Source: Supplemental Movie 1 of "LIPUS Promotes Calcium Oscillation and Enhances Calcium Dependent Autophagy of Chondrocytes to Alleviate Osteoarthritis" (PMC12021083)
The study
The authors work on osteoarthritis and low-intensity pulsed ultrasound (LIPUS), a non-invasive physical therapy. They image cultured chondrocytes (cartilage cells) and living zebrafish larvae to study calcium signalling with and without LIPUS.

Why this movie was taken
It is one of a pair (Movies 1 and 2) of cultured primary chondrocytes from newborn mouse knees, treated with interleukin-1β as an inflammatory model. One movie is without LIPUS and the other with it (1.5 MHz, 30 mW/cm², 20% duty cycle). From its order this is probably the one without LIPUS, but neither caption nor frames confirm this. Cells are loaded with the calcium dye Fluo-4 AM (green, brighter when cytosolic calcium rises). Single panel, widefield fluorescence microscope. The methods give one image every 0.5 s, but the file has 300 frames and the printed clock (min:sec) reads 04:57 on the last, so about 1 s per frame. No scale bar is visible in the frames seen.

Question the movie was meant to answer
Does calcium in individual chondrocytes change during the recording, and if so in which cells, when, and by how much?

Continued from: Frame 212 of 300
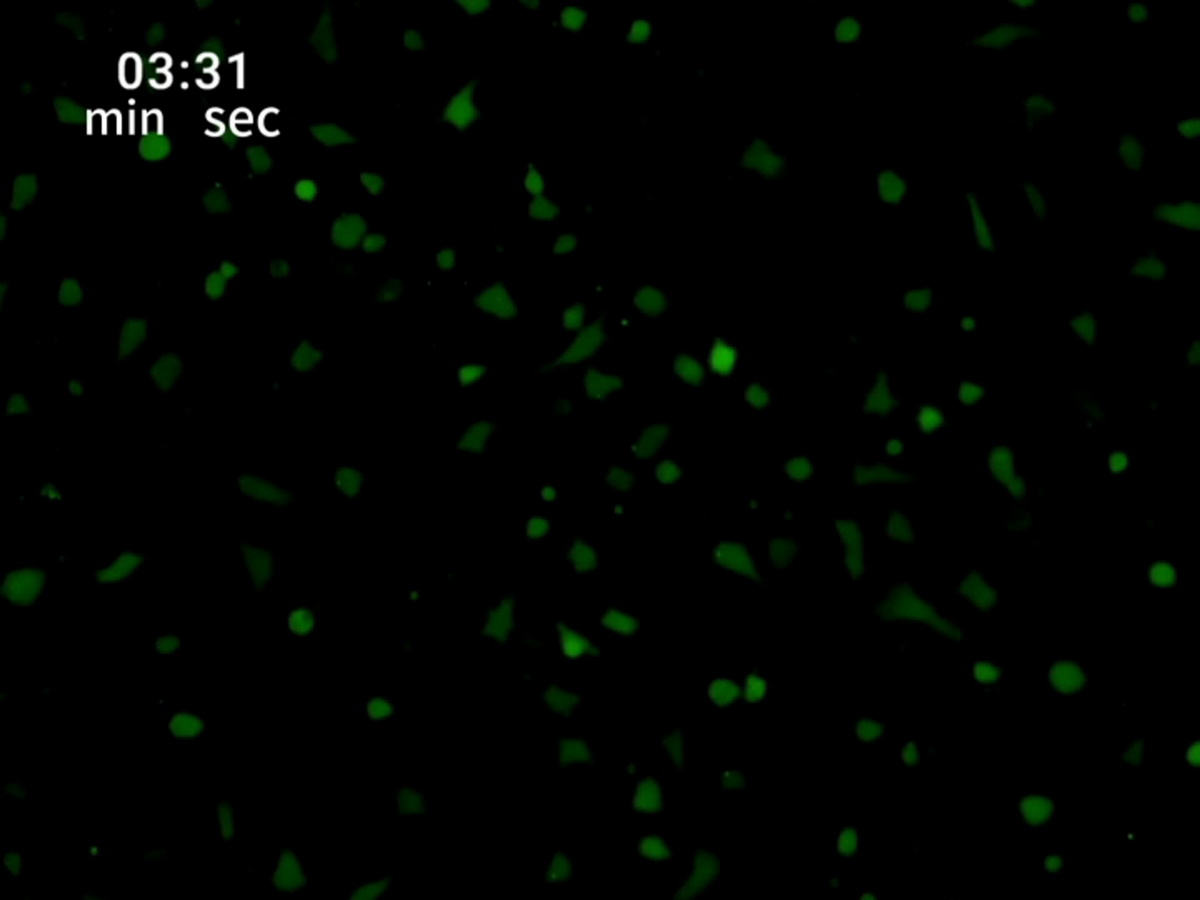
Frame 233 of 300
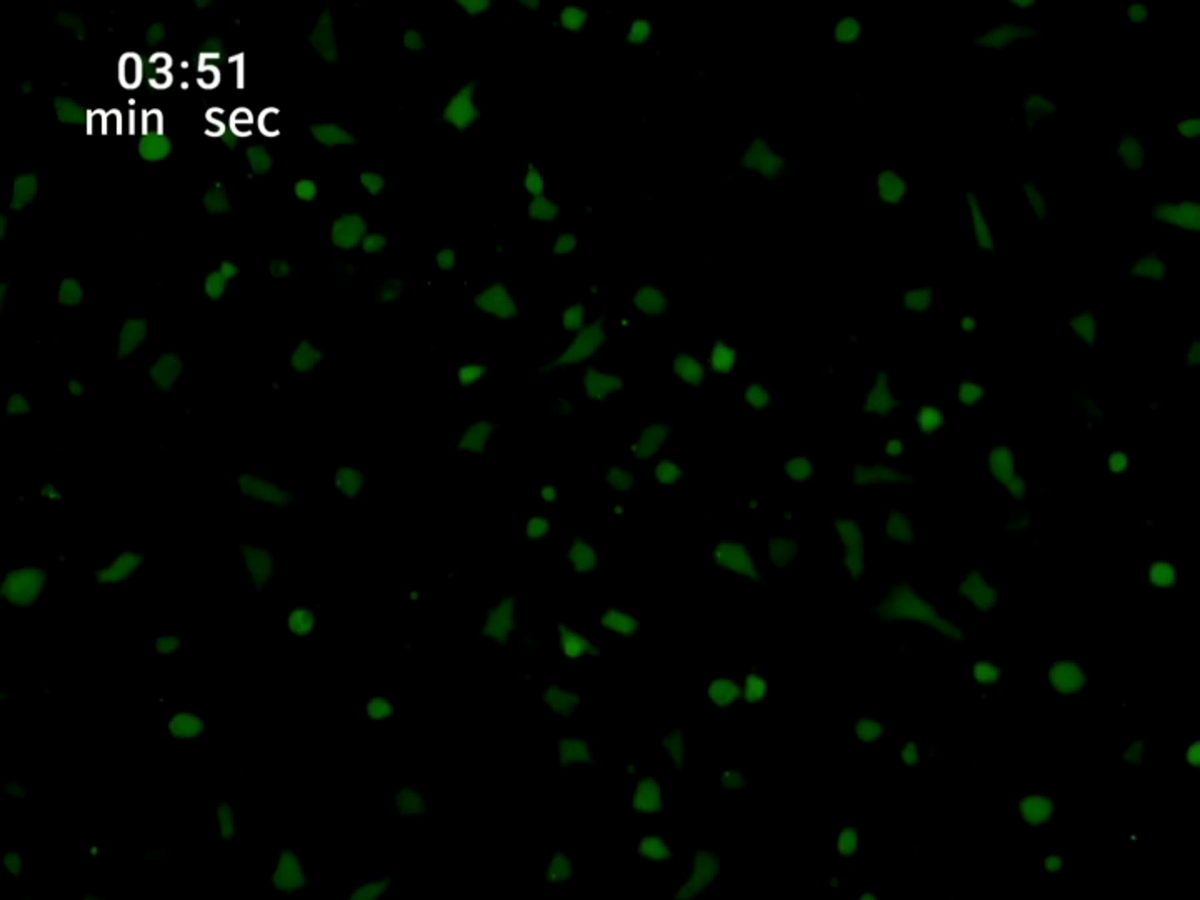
The rounded chondrocyte in the middle of the culture is now clearing its calcium load, so its rise was a true transient. Its Fluo-4 signal peaks near 03:32, is half recovered by about 03:44 and is still falling at 03:51. A steep climb and slower fall fit release or influx that shuts off quickly, leaving SERCA and plasma-membrane pumps to remove the calcium. The small angular cell that started with it peaks later, near 03:35, about 55% above baseline, and also decays. The first round responder leaves its plateau from about 03:35 and drops most of the way back.

An oval cell several cell widths away shows a calcium wave inside a single cell. At 03:39 one end more than doubles within about a second while the other end has hardly changed; the signal then spreads along the cell and evens out by about 03:45, with the first end already dimming. The far end rises only about a third. Spread of this kind suggests local release or entry at one end, carried onward by diffusion and perhaps by calcium-induced release that weakens on the way. The round cell beside it does not respond, so the wave stops at the cell's edge.

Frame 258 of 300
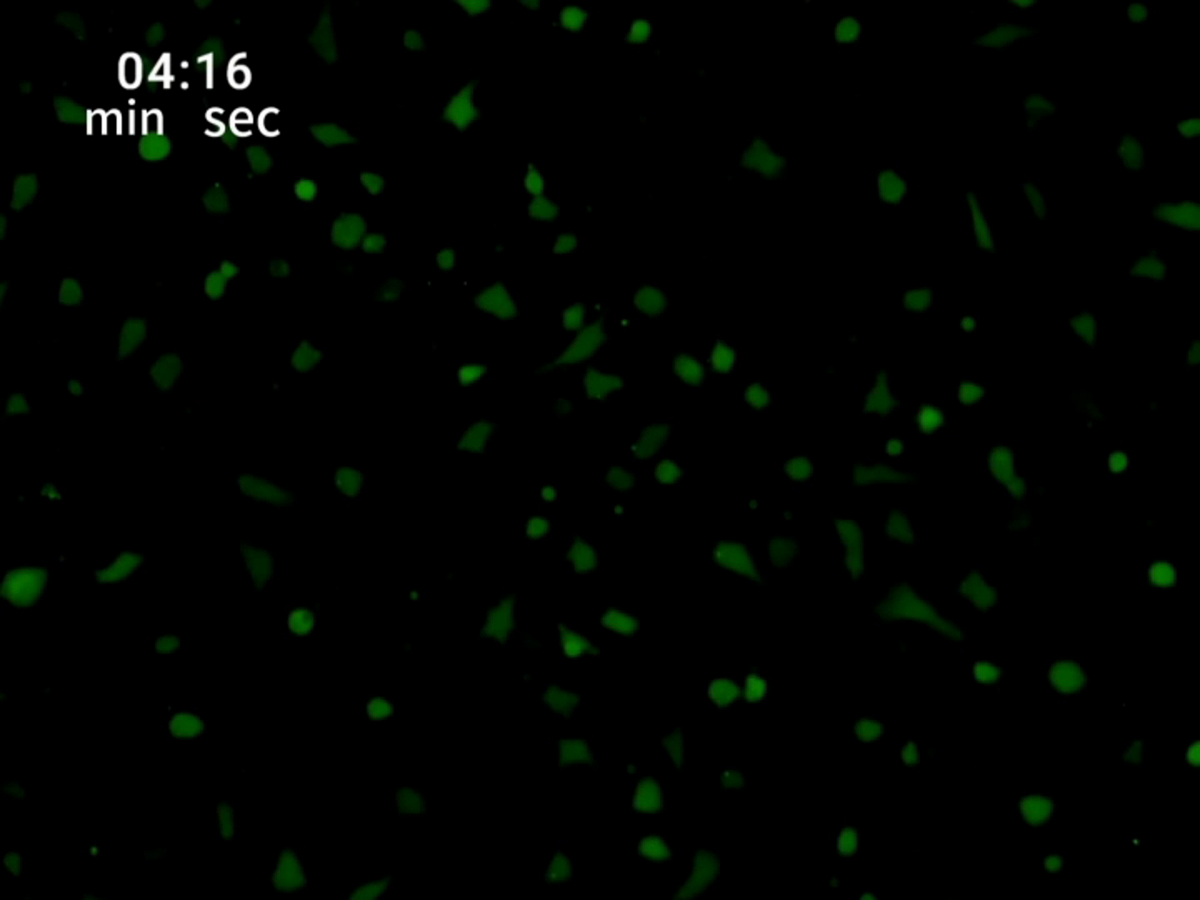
The rounded chondrocyte in the middle of the culture finishes clearing its calcium, and by 04:16 its Fluo-4 signal is back at the level from which it rose. Peak to recovery takes about 40 seconds, against less than 20 for the first round responder's early spike to lose most of its rise, which fits a larger load or a little continuing influx opposing the pumps.

A large isolated cell at the edge of the field begins its own response. Its signal turns upward at about 03:51 and is nearly 50% higher by 04:16, strongest in the cell body. The cell does not shrink or round up, and its total light rises with its brightness, so contraction is an unlikely cause. This slow build resembles the star-shaped cell's onset more than a sharp ER release, so modest sustained influx is plausible.

The first round responder steps up a third time, about 15% within a few seconds from 04:10, and holds there, so it remains one of the few repeatedly active cells. Two small cells at the top of the field drift upward by roughly a tenth. Most other cells stay near baseline, and activity remains sparse.

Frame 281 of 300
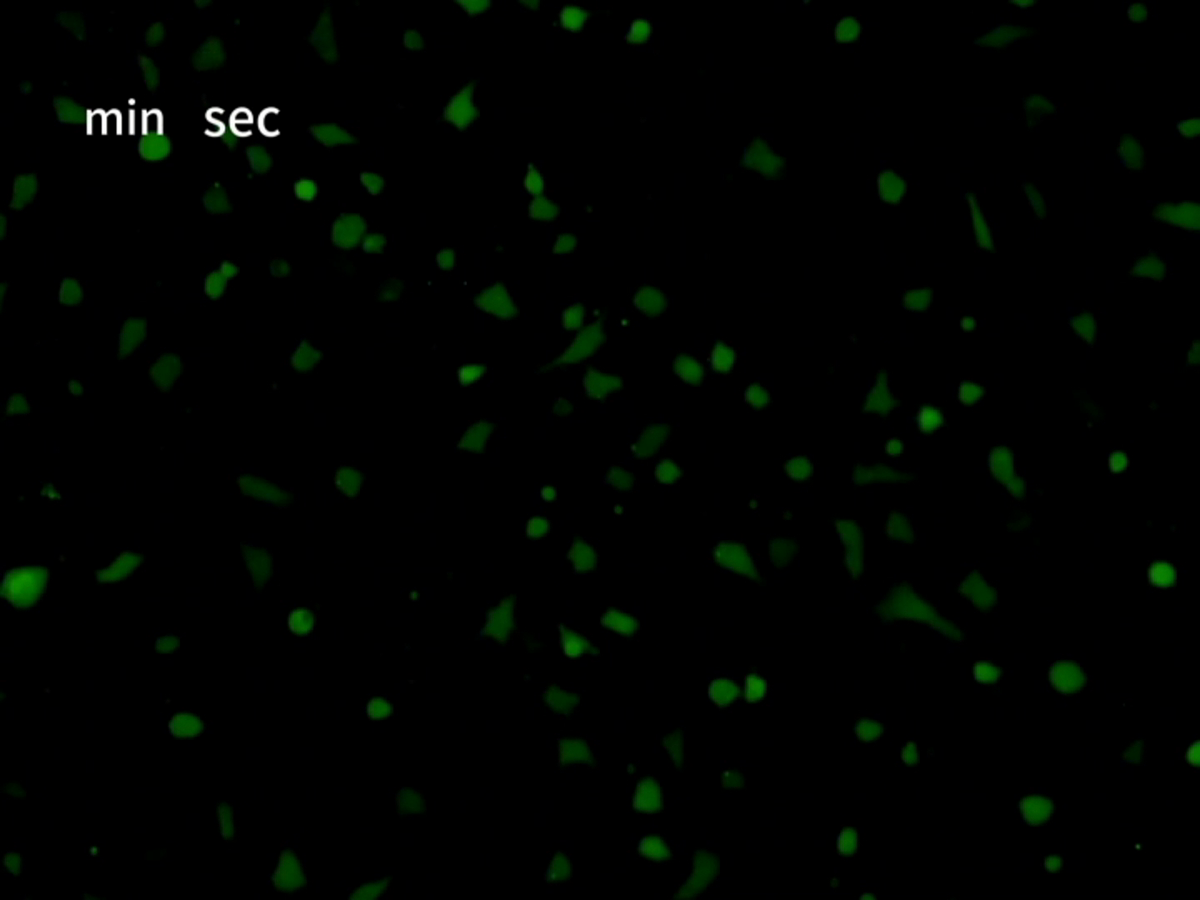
The large isolated chondrocyte at the edge of the field keeps loading its cytosol with calcium. Its Fluo-4 signal climbs through the whole interval, from about 50% above its resting level at 04:16 to about 95% above it at 04:38, and the climb slows only at the end, so this is a ramp nearing its top rather than a plateau. The cell's outline does not contract and its total light rises with its brightness, so more calcium is a better explanation than thickening. As in the star-shaped cell, influx or gradual release that outpaces the pumps for tens of seconds would explain it.

Other isolated cells near the borders of the field rise more gently over the same seconds: a round cell at the top and another at the opposite edge each gain roughly a tenth. They are far apart, so no wave joins them; a slow change in the medium or gradual de-esterification of dye could add to such small drifts.

The first round responder sags slightly from its last step and starts up again at about 04:37. The middle cell and the star-shaped cell show no new large response. Cells exposed where the clock digits vanished cannot be judged as newly active.

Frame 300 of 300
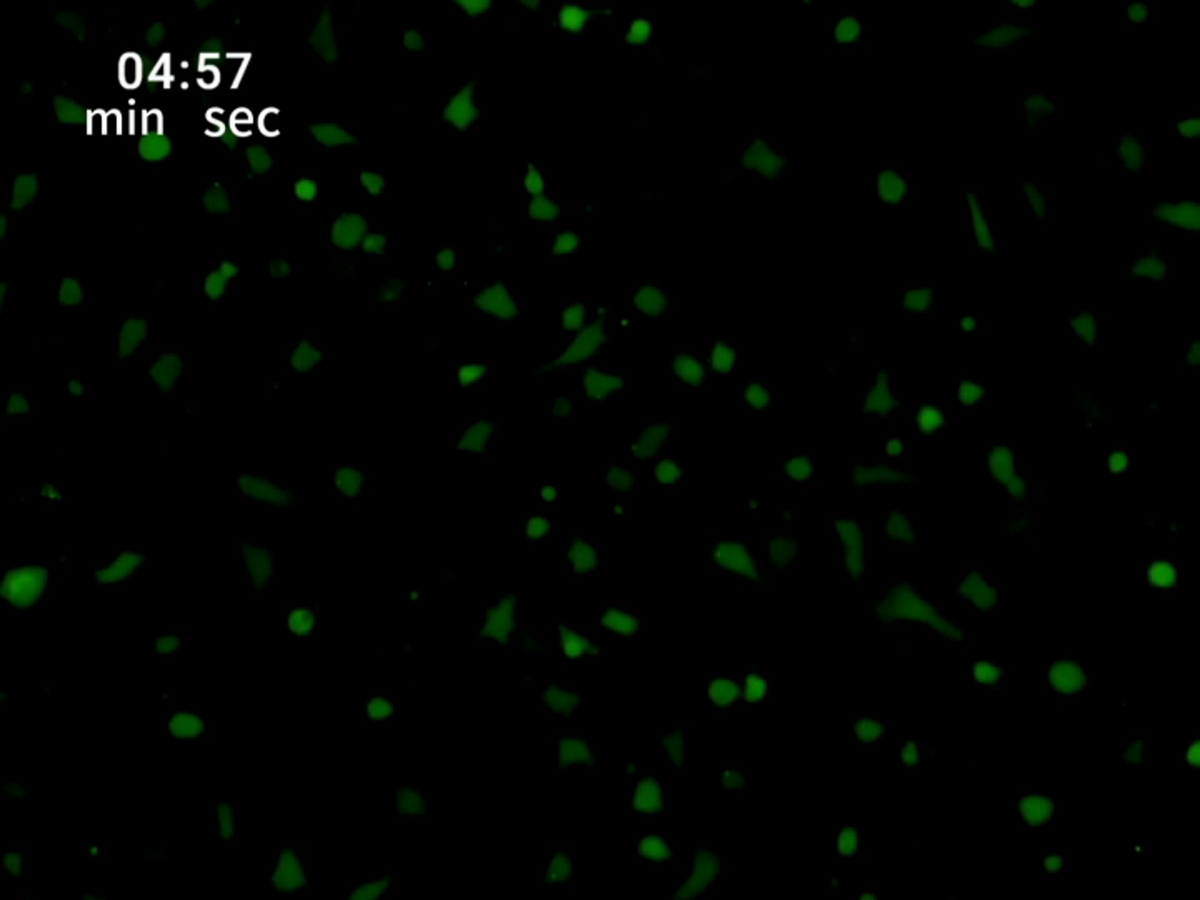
The chondrocytes do not end at rest: one fires as the recording stops. The oval cell that responded beside the first round cell at 00:10 jumps again from about 04:55, gaining roughly 60% in its last two seconds and brightening first at one end as before. Its peak and recovery are not recorded.

The large isolated cell at the edge of the field reaches its maximum near 04:43, a little more than double its starting signal, and has given back about a quarter of its last rise by 04:57, so pumping is beginning to win. A round cell at the top of the field climbs steeply, from about 50% above its starting level to about double it, and a thin side process comes into view. Its body brightens without spreading, so rising calcium is more likely than outgrowth, and the process may simply have become bright enough to see. Its small neighbour and a cell at the opposite edge also rise, more gently.

Over five minutes roughly one cell in eight or nine, of about 120, gave a clear response, some as brief spikes, some as slow swells, and no wave visibly crossed between neighbours. In IL-1β-treated calf cartilage 14% of cells fired spontaneously, against 31% of controls (PMC6331554). This movie alone cannot show what ultrasound does.

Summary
Chondrocytes keep resting cytosolic calcium low by pumping it into the ER and out of the cell. Fluo-4 brightens when influx or ER release outpaces those pumps. Over five minutes under IL-1β, most of about 120 cells stayed near baseline and roughly one in eight or nine gave a clear response. A round cell and an oval cell fired within the same second at about 00:10, and the upper cell of a touching pair followed more weakly; all three repeated at lower amplitude by 01:14. A star-shaped cell swelled slowly to about 85% above its start near 02:20 and was back by about 03:31. A rounded cell in the middle of the culture rose repeatedly by 20–40%, then doubled at 03:32 and recovered by 04:16; a distant angular cell began within two seconds of it. The first round cell responded again from 03:07. At 03:39 another oval cell carried a wave from one end to the other. A large cell at the edge of the field doubled between 03:51 and 04:43 and then began to fall. As the movie ended, a cell at the top was still climbing and the first oval cell fired again. No wave visibly crossed between neighbours.

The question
Yes: calcium changes in individual chondrocytes, at different times and in different forms. Approximate peak Fluo-4 rises above each cell's own baseline are 120% (first round cell, 00:14), 80% (first oval cell, 00:12), 40% (upper cell of the pair, 00:21), 85% (star-shaped cell, 02:20), 40% (triangular cell, 02:47), 105% (middle cell, 03:32), 55% (angular cell, 03:35), 60% (second oval cell, 03:39) and more than 100% (edge cell, 04:43). These come from the published video, so they rank the cells and approximate ΔF/F but are not calcium concentrations. Total cell light rises with brightness in the star-shaped and edge cells, so shape change does not explain them. No ultrasound is marked here, whereas the companion movie is labelled before, with and after LIPUS, so this is very probably the unstimulated recording. By the same count, brief rises above 30% occur in about 6% of cells here and about a third of cells there. That field already had active cells before the ultrasound and a changing background, so two movies cannot prove the effect.

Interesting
1. Responses came as brief spikes and as slow swells of a minute or more, and the first round cell gave both a spike and a plateau. Slow swells could reflect sustained entry and spikes ER release. I am confident of the difference in timing but not of the mechanism. Removing external calcium, or blocking Orai, TRPV4 or IP3 receptors, should separate them.

2. In the second oval cell one end doubled within about a second while the far end rose only a third, seconds later; the first oval cell and the triangular cell also started at one end. Local release or entry followed by diffusion would explain this. The spread is clear, its origin a guess. Faster imaging with an ER calcium sensor, with and without IP3 receptor block, would tell.

3. A few cells fired repeatedly while touching or close neighbours stayed quiet, so firing probably depends on each cell's own state, such as receptor level, differentiation or IL-1β response. Two pairs of distant cells nevertheless began almost together, which could be chance or a diffusible cue such as ATP. Adding apyrase to remove ATP would test the cue; staining the same cells for Col2a1 and MMP13 would test the state.

